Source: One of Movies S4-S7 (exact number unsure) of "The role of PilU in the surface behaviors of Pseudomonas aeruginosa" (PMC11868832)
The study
The authors label type IV pili (thin filaments that extend and retract) in living Pseudomonas aeruginosa, track single cells, and compare wild type with mutants lacking PilU, a homolog of the pilus disassembly motor PilT.

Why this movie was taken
It is an example from the part on contacts between cells moving on a surface. The strain is either wild type or ∆pilU (unsure which), carrying an arabinose-induced pilin, PilA-S99C, that can be labelled. Bacteria are on glass in a flow cell at 30 °C. Single panel: bright field shows cell bodies; green is Alexa Fluor 488 C5-maleimide, used to label pilin, with cell bodies also imaged in this channel. Stated interval for these movies is 2 min per frame; 46 frames, no printed clock. Scale bar 5 µm.

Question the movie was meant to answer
How does a cell moving on the surface behave when it meets another cell?

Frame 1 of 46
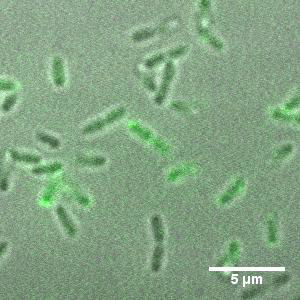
Pseudomonas aeruginosa cells have settled on glass, where they can pull themselves along by twitching. In this species, type IV pili grow mainly from the cell poles: PilB drives assembly from PilA pilin held in the inner membrane, the tip sticks to a surface or a neighbour, and PilT drives disassembly that reels the filament in and drags the cell. PilU works with PilT, probably helping retraction under load, so contact with another cell, which may add drag or an anchor, is a useful test of the machinery. The strain here may have or lack PilU.

The population is still sparse, with single rods, a few touching neighbours and some end-to-end pairs whose mid-cell constriction suggests late division. Several rods have one sharp end and one blurred end, so they are probably tilted, held by one pole. Maleimide signal differs strongly between neighbours, from nearly dark to bright around the envelope, probably because cells differ in PilA-S99C expression or in how much labelled pilin they exposed and took back in; leftover surface dye could contribute. No separate pilus filaments can be made out, so pilus activity will have to be inferred from movement. Cells already in contact, such as the cluster of dim and bright rods, and isolated rods nearby offer the comparison, but one frame cannot show who is moving.

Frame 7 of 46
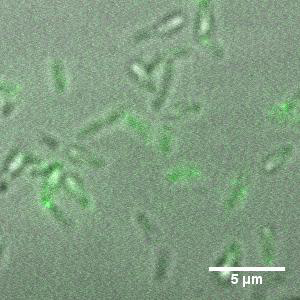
At least two sibling pairs have come apart at their shared poles, supporting the earlier reading of late division. The dim pair first swings about its junction like a hinge, straightens, then opens into a widening gap. The bright central pair stays nearly straight for about six minutes before one daughter turns sharply while its sister stays near the same neighbour. Hydrolases probably cut the last septal wall, letting the daughters swivel; pilus retraction at the outer poles could then pull them apart, though flow or elastic release could also turn them.

Contacts elsewhere mostly hold. The dim rod below the bright cluster shifts by under one micrometre until its pole meets a bright neighbour, while the two isolated bright rods mainly pivot or rock in place. That suggests anchorage with only short, weak pulls, and does not reveal whether PilU is present. A focus shift blurs the last frame, but the pilin signal had already dropped by nearly a fifth while the cells were still sharp at 10 min, so probable bleaching, or some loss of label, also contributes.

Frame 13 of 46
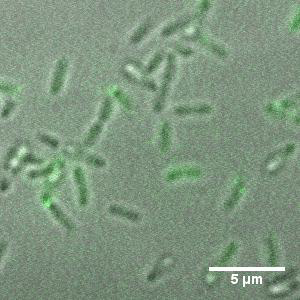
The clearest response to contact is joint movement: the dim dividing rod and the labelled daughter at its pole travel together instead of parting. The daughter moves about 2 µm, leaving its sister behind, while the rod pivots about 35° steeper with its far pole near the bright cluster; their touching poles remain close throughout. Pilin signal appears as a bright cap at both labelled daughters' poles at 18 min. The travelling daughter's cap lies on the side it is moving toward, which would fit its own pili pulling on the glass ahead while adhesion, or a pilus gripping the rod, keeps the pair coupled. At 20 min the sister's cap stretches about 1.3 µm beyond its body, toward the pole of the long thin rod, and is gone 2 min later; the sister shifts less than 0.5 µm that way. This is probably a short-lived bundle of labelled pili, although fast cell movement between exposures could also smear the label, and no single filament is resolved. The rod's sharper mid-cell waist suggests its own division is advancing.

In the upper group, another end-to-end pair separates fairly abruptly about midway, probably siblings; one partner then lies beside the labelled cell nearby. The earlier dim daughters keep turning and spread from about 3 to 4 µm apart. Most other rods hold position, so movement remains short and local, and PilU status stays unresolved.

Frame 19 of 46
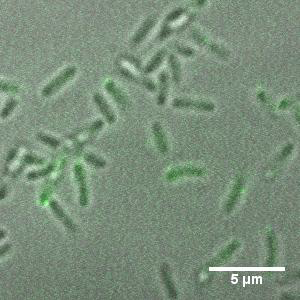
The dim dividing rod now splits, confirming that its waist was a late septum. It stays nearly straight for about four minutes, then kinks sharply within a single 2-min interval, probably as the last septal wall gives way and stored tension is released. The daughter nearer the labelled cell first tips up from the glass, then lies down almost parallel to that cell, exchanging a pole contact for a side-by-side one. Its sister stays close to it at the new poles, and this arrangement holds, so whatever coupled the cells earlier did not keep pulling them along.

The long thin rod in the upper group also divides, leaving two offset daughters. Contact here is therefore being remodelled largely by division, though pili could help swing the daughters.

Away from neighbours, one dim rod pivots roughly 50° over six minutes, then abruptly disappears, probably by detaching. Turning thus needs no cell contact. No filament is resolved, so PilU status remains open.

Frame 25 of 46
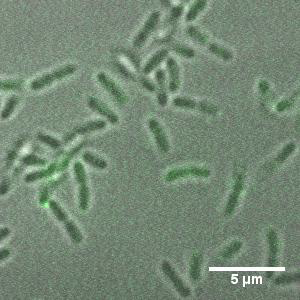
The crowded cells are now remodelling their contacts by lying down as well as by dividing. Beside the pilin-rich cluster, the dim sister flattens at the last-but-one step, then a strongly labelled rod stretches out beside it in the last 2 min. Both previously looked tilted; pili, new polar adhesion or release of a neighbour could have brought them down. The rod below the cluster keeps one pole against its labelled neighbour while a clear mid-cell waist appears, so growth and division proceed without breaking that contact. The parallel pair also persists.

Near the bottom, a labelled rod abruptly becomes two separated daughters, probably by late septal splitting. The neighbouring dim rod then swings, mostly in the last 2 min, bringing one pole near a daughter. A pilus between them could pull it, but free pivoting or flow fits too.

The isolated rod near the labelled cell lengthens and its pole advances about 0.8 µm toward that cell, so growth could explain much of this approach. PilU status remains open.

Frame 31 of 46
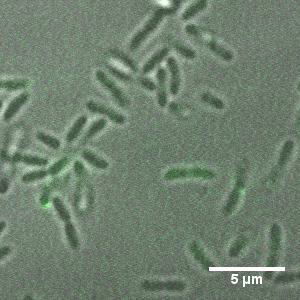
The labelled rod in the pilin-rich cluster rears up at the end of this interval. It lies flat and acquires a clear waist for about ten minutes, then in the last 2 min its outer half lifts off the glass, while its inner pole stays down, crowded between two neighbours. Holding by that pole while the other attachment fails could raise it; flow, a flagellum or pilus pulls at the crowded end are possible drivers.

Division also loosens the group. Above the cluster, a waisted rod splits within about 2 min; one daughter swings toward a short dim neighbour, stays there briefly, then flips back beside its sister. Contact did not hold it, so it was probably swivelling on a polar attachment. Toward the upper group, another constricted pair stays straight until a late 2-min step, when the daughters jump apart and one tips up beside a neighbour's pole.

Three departures follow in successive steps: a dividing rod, a lone rod, then the V-shaped pair, which probably detached or slipped out of view. Both isolated and touching cells left, so contact did not ensure retention.

Near the bottom, the dim rod and its labelled neighbour both turn, stay pole to side for about four minutes, then part as the dim rod moves off, weakening the idea of a sustained pilus pull. The rod below the cluster keeps its polar neighbour, waisted but still joined. PilU status remains open.

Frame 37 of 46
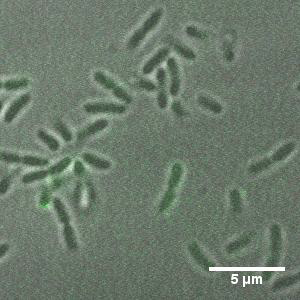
Several cells are now swivelling on what is probably one anchored pole, whether or not they touch a neighbour. The isolated labelled rod barely turns at first, swings nearly 90° in one 2-min step, then rocks by smaller angles with a visible waist. With no contact nearby, a pilus pull on the glass, flow or a loosening attachment could turn it. Above the pilin-rich cluster, the same daughter again leaves its sister's side, swings beside the short dim neighbour, turns partly away, then returns. This repeated reversal favours a polar pivot over steady reeling-in by the neighbour. The reared-up labelled rod behaves differently: its outer half stays off the glass and barely shifts, so its crowded pole is holding firmly.

Beside the isolated rod, the labelled pair kinks and separates; one daughter is gone 2 min later, so division again precedes loss from the surface. The bright-centred pair in the upper group also disappears, while its labelled neighbour stays and constricts. At the far side, a tilted rod lies down only in the last step, exposing its own waist. The rod below the cluster still holds its polar contact. No filament is resolved, so PilU status stays open.

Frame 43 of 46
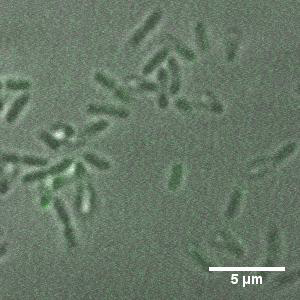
Division now frees one daughter of the isolated labelled rod, and its sister stays put. The waisted rod holds together for about eight minutes; within the next 2 min it is half as long, one daughter gone and the other still at its original end. That daughter probably kept the anchored pole, while the other was released by septal splitting and washed away or swam off. The pair at the far side shows a milder version: one half tips off the glass repeatedly beside its stationary partner.

Above the pilin-rich cluster, the swivelling daughter keeps tipping, lying down and reorienting without leaving, which strengthens the polar-pivot reading. Nearby, a rod swings roughly 35° to lie along a constricted pair, then swings back within 2 min, so this alignment was not captured by contact. Isolated rods turn as readily, favouring tethered pivoting, driven by flow, a flagellum or brief pilus pulls. Standing up beside a neighbour ends differently for different cells: the upright daughter in the upper group lies flat again within the first 4 min, whereas the reared-up rod at the cluster stays raised. The rod below the cluster keeps its polar contact and remains undivided. PilU status stays open.

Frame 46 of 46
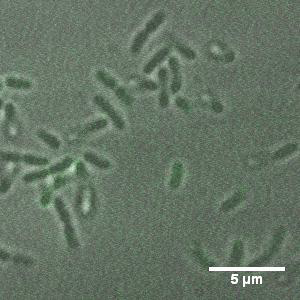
The swivelling daughter above the pilin-rich cluster finally lets go. It backs off its short dim neighbour and blurs within 2 min, then is gone in the next step, while the neighbour stays put. Its polar hold was therefore reversible, and repeated contact did not retain it. In the upper group, a lone rod also vanishes within the first 2 min, and the tilted cell beside it swings roughly a quarter turn about its lower pole.

The rod near the constricted pair barely moves for 4 min, then swings about 35° to lie alongside it again. A pilus pull could do this, but a rod near the labelled lower cells swings by a similar amount in the same step, so flow or tethered pivoting fits too.

The reared-up labelled rod at the cluster keeps its outer half off the glass, and the rod below it ends undivided and still in polar contact. Across the movie, contacts variously persist, re-form or break, with division and weak anchorage dominating. Without resolved filaments, PilU's presence or role cannot be judged.

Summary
The rods hold the glass mainly by one pole, grow, divide and reposition their daughters. Type IV pili could supply some of the pull, but no single filament is resolved, so their activity is mostly inferred. In the first 12 min, sibling pairs hinge apart. By 24 min a dim dividing rod and a labelled daughter have travelled together about 2 µm with poles close; during that move pilin caps appear at the poles of both labelled daughters, and at 20 min the sister shows a brief pilin streak about 1.3 µm long. The rod then kinks and splits by 36 min, and its daughter comes to lie beside the labelled cell. Tilted cells lie down near the pilin-rich cluster by 48 min. Between 48 and 60 min, division frees a daughter that swings around a dim neighbour, other cells leave the glass, and a waisted labelled rod at the cluster rears up, staying raised to the end. By 72 min, isolated and touching rods both swivel. At about 80–82 min the isolated labelled rod divides and loses one daughter. The swivelling daughter lets go between 84 and 88 min. Growth, septal splitting and reversible polar anchorage explain most changes. Pilin signal near the cluster falls steadily by more than 80%, probably through bleaching, with dilution by growth and label loss possible.

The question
The movie answers partly: a cell meeting another shows no single response. It may move with its neighbour (frames 7–13), settle side by side (13–25), keep a polar contact (the rod below the cluster, touching in frames 13–46) or swing in, turn away and return before leaving (frames 25–45). The study's captions name two outcomes of touching, turning and standing upright. Candidates for both are here: besides the turning cells, a daughter in the upper group stands up beside a neighbour's pole and lies down again by frame 39, and the labelled rod at the cluster stands partly up from frame 31 onward. Most encounters arise from division, growth or swivelling, with little sustained crawling. Isolated cells also turn, tilt and detach, so these behaviours do not require contact. The joint movement could reflect a pilus pull or adhesion. Without a known strain or a matched comparison, the movie cannot show a role for PilU.

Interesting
Constricted cells separate on different schedules. The rod below the cluster has a waist in frame 25 and is still joined in frame 46, over 40 min later, and its visible length stays near 3.7 µm after frame 29. The isolated rod parts about 20 min after its waist becomes clear in frame 32. Neighbours may restrain separation, or septal cleavage may vary. I am confident of the timing, not the cause. FtsZ and membrane markers in touching and isolated cells would test it.

One daughter may inherit the anchor. After the isolated rod divides, one stays and one vanishes. Old-pole adhesin or holding pili could explain this, with moderate-to-low confidence. Tracking pole age across many divisions, with adhesin or pilus mutants and controlled flow, would test it.

The pilin caps and streak in frames 10–11 may be labelled pilus bundles caught during movement, with low-to-moderate confidence, because they last only one or two frames and cell motion between exposures could smear the label. Imaging pili every second or so, with a pilus-less mutant and cysteine-free pilin as controls, would test it.

